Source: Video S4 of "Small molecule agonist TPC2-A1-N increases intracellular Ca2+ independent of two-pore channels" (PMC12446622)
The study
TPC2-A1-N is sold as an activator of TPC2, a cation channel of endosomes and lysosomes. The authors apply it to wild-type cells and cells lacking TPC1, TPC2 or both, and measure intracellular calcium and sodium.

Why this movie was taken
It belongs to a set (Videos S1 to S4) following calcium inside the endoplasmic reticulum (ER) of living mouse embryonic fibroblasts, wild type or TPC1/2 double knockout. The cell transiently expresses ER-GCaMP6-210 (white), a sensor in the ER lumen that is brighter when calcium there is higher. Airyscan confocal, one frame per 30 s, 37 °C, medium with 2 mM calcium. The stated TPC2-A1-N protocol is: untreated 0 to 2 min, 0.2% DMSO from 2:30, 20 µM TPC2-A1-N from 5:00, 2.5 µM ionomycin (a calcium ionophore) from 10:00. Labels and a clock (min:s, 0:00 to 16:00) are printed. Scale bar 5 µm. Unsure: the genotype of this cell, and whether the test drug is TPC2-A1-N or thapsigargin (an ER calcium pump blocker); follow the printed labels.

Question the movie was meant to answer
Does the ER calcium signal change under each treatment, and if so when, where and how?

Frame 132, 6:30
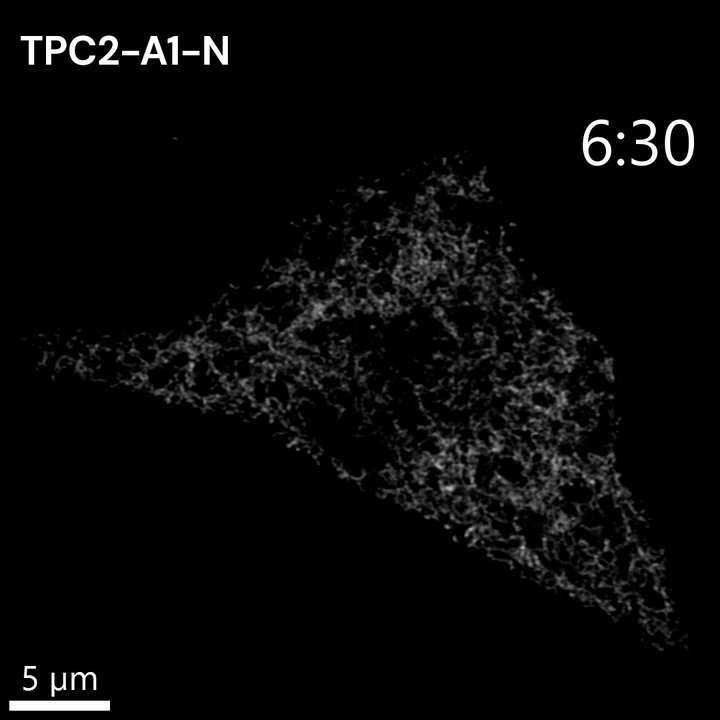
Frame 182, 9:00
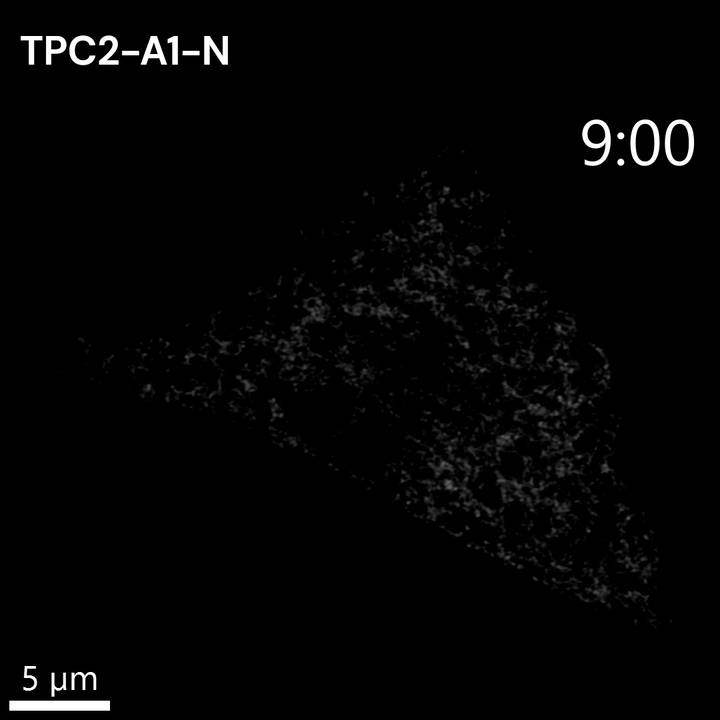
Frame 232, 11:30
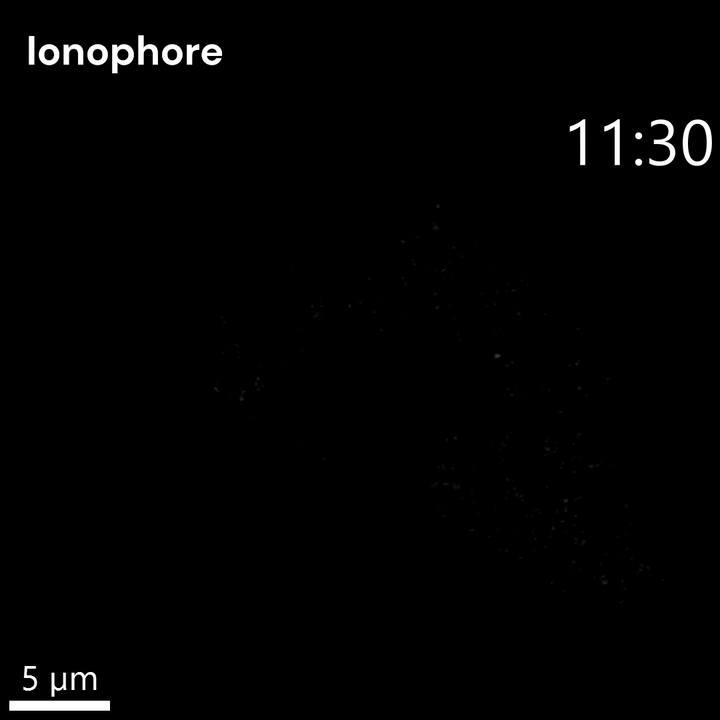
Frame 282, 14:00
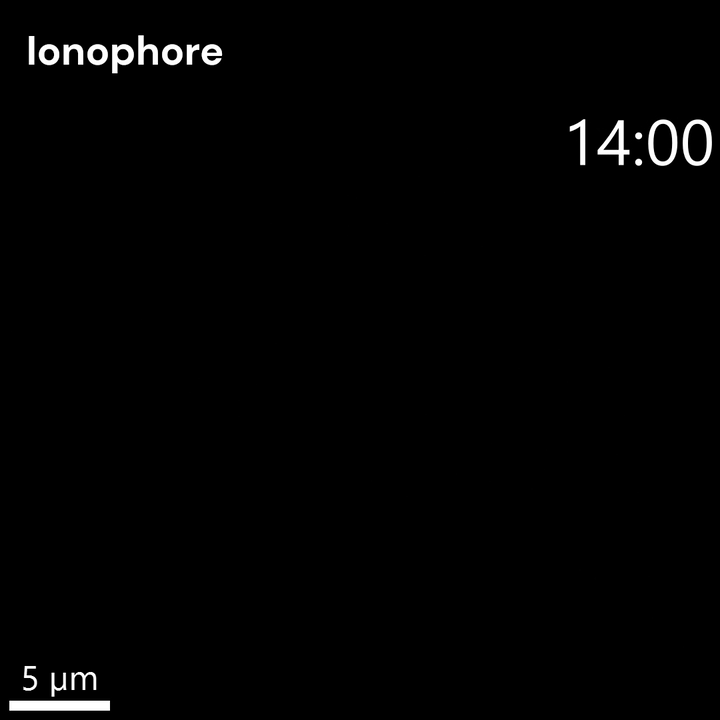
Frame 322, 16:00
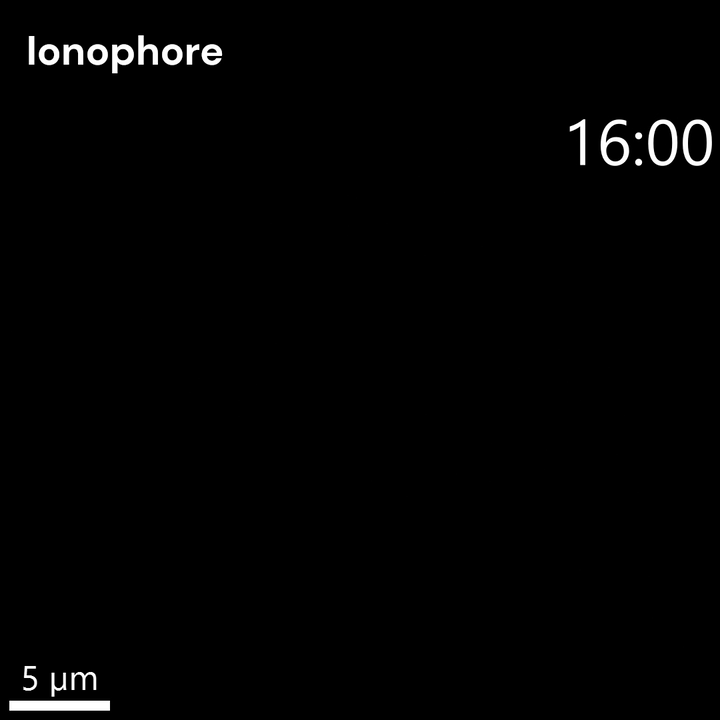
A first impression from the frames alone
Brief rebound and beading of the ER signal in the first frame after the ionophore label. Seen: at 10:00 (frames 202 and 211, the same image before and after the label appears) the ER is faint, short thread-like pieces. At 10:30 (frame 221) it is brighter, compact dots across the cell, and by 11:00 these are fading again. The notes called this stretch smooth, with no break at the label. Inference: a small early ionomycin effect may already occur within 30 s, either a little calcium entering the emptied lumen or tubules breaking into beads that concentrate the sensor. If so, the return near 16:30 would be a second phase, not the first response. Refocusing or disturbance during addition could also do this.

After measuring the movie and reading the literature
Claimed calcium rebound at 10:30 is absent
In this one cell the ER calcium signal does not brighten at 10:30 but roughly halves, as in the step before; a weak, short-lived rounding of the remaining fragments is possible but unproven.

Three tests this finding needs cannot be run: raw intensities, vehicle in place of ionomycin, and an inert ER marker. What follows rests on one cell in a compressed display video.

The question was whether the ER, largely emptied of calcium by TPC2-A1-N, briefly regains signal and breaks into beads in the image after the ionophore label.

It does not regain signal. Each 30 s image is held for about ten video frames, with constant values within each hold. The cell mean falls from 1.12 at 9:30 to 0.58, 0.31 and 0.12 at 10:00, 10:30 and 11:00. The step into 10:30 (0.53) matches the one before (0.52). Lower right and apex, the places named, fall by about half. Only 7 of 80 local tiles brighten, close to neighbouring steps. The single brightest pixel does rise at 10:00 and 11:30, but not at 10:30. The same measure catches the real return at 16:30, from 0.0002 to 3.36. The first reader's refuting condition, 10:30 no higher than 10:00, is met in the video pixels.

The beading is less clear. Numerically dimming the 10:00 image reproduces most of the size and elongation of the 10:30 fragments, and contrast rescaling makes 10:30 look like compact dots. Yet 10:30 has more round fragments than those controls at two of three thresholds (z 2.0 to 3.4), the clearest excess of nine steps. It is weaker at the third threshold, gone by 11:00, and uncorrected for many comparisons. I treat it as an unproven hint; its cause is untested.

The companions show an unmistakable ionomycin response: one strong return at 10:30 in S1 and 11:30 in S2 and S3, with round bodies in S1 and S3. A small rebound that fades first is seen in 0 of 3. In the paper, traces rise once, tens of seconds after ionomycin, apart from tiny wobbles in a few grey lines. The passages read mention no early rebound. Fig. S10, with the S4 stills, could not be opened as an image. Ionomycin fragments the ER of neurons (PMC2668765), so beading would be a known kind of event.

Outside this finding, S4's return comes about 6.5 min after the label, against 0.5 to 1.5 min in S1 to S3. Late delivery and a cell difference cannot be separated here. It is the first visible return, not a second phase.

Verdict: the rebound is not real; the dots are probably mainly an effect of dimming.

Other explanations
1. Early calcium entry by ionomycin with a net rise at 10:30: contradicted by the fall in mean, top 500 pixels, maximum and both named regions. About 2%. Small entry masked by larger loss is untestable without raw data.
2. Slight, brief beading of ER fragments without brightening: for it, the round-fragment excess at 10:30 (z 2.0 to 3.4 at thresholds 5 and 8). Against it, z 0.7 to 1.7 at threshold 12, no persistence at 11:00, no change in area or elongation, one cell, many comparisons. About 15%.
3. Refocus or movement on addition: the decline pauses at 2:30 (ratio 1.011) and 5:00 (0.986), the first images after other additions, and Figure 5B shows a small blip at drug addition. No upward step at 10:00 or 10:30, but it could alter fragment shape. About 5%.
4. Codec flicker or mixed frames: values are constant within each held image. Excluded as a cause.

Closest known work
PMC12446622 (source, opened): same cells, sensor and drugs; reports the later ionomycin-induced return, not an early one. PMC2668765 (opened), nearest for beading: 5 µM ionomycin causes ER fission in neurons, dependent on NMDA receptors and supported by FRAP; here the cells are fibroblasts and rounding is only a weak statistical hint. PMC4599735 (opened): ER-targeted GCaMP with ionophores used for calibration; no two-phase return in the passages read. PMC13462750: listing only. Left as new: nothing established.

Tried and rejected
A brighter single video frame within 10:00 or 10:30: none. Rebound in lower right, apex or left regions: all fall. Local rebound: 7 of 80 tiles, close to neighbouring steps. Downsampling to sheet size as the cause of apparent brightening: rejected, 10:30 stays dimmer (0.242 against 0.458). My first statement that shape fully matched dimmed controls was too strong: testing three thresholds and nine steps showed a weak rounding excess peculiar to 10:30. Same event in S1 to S3: absent.

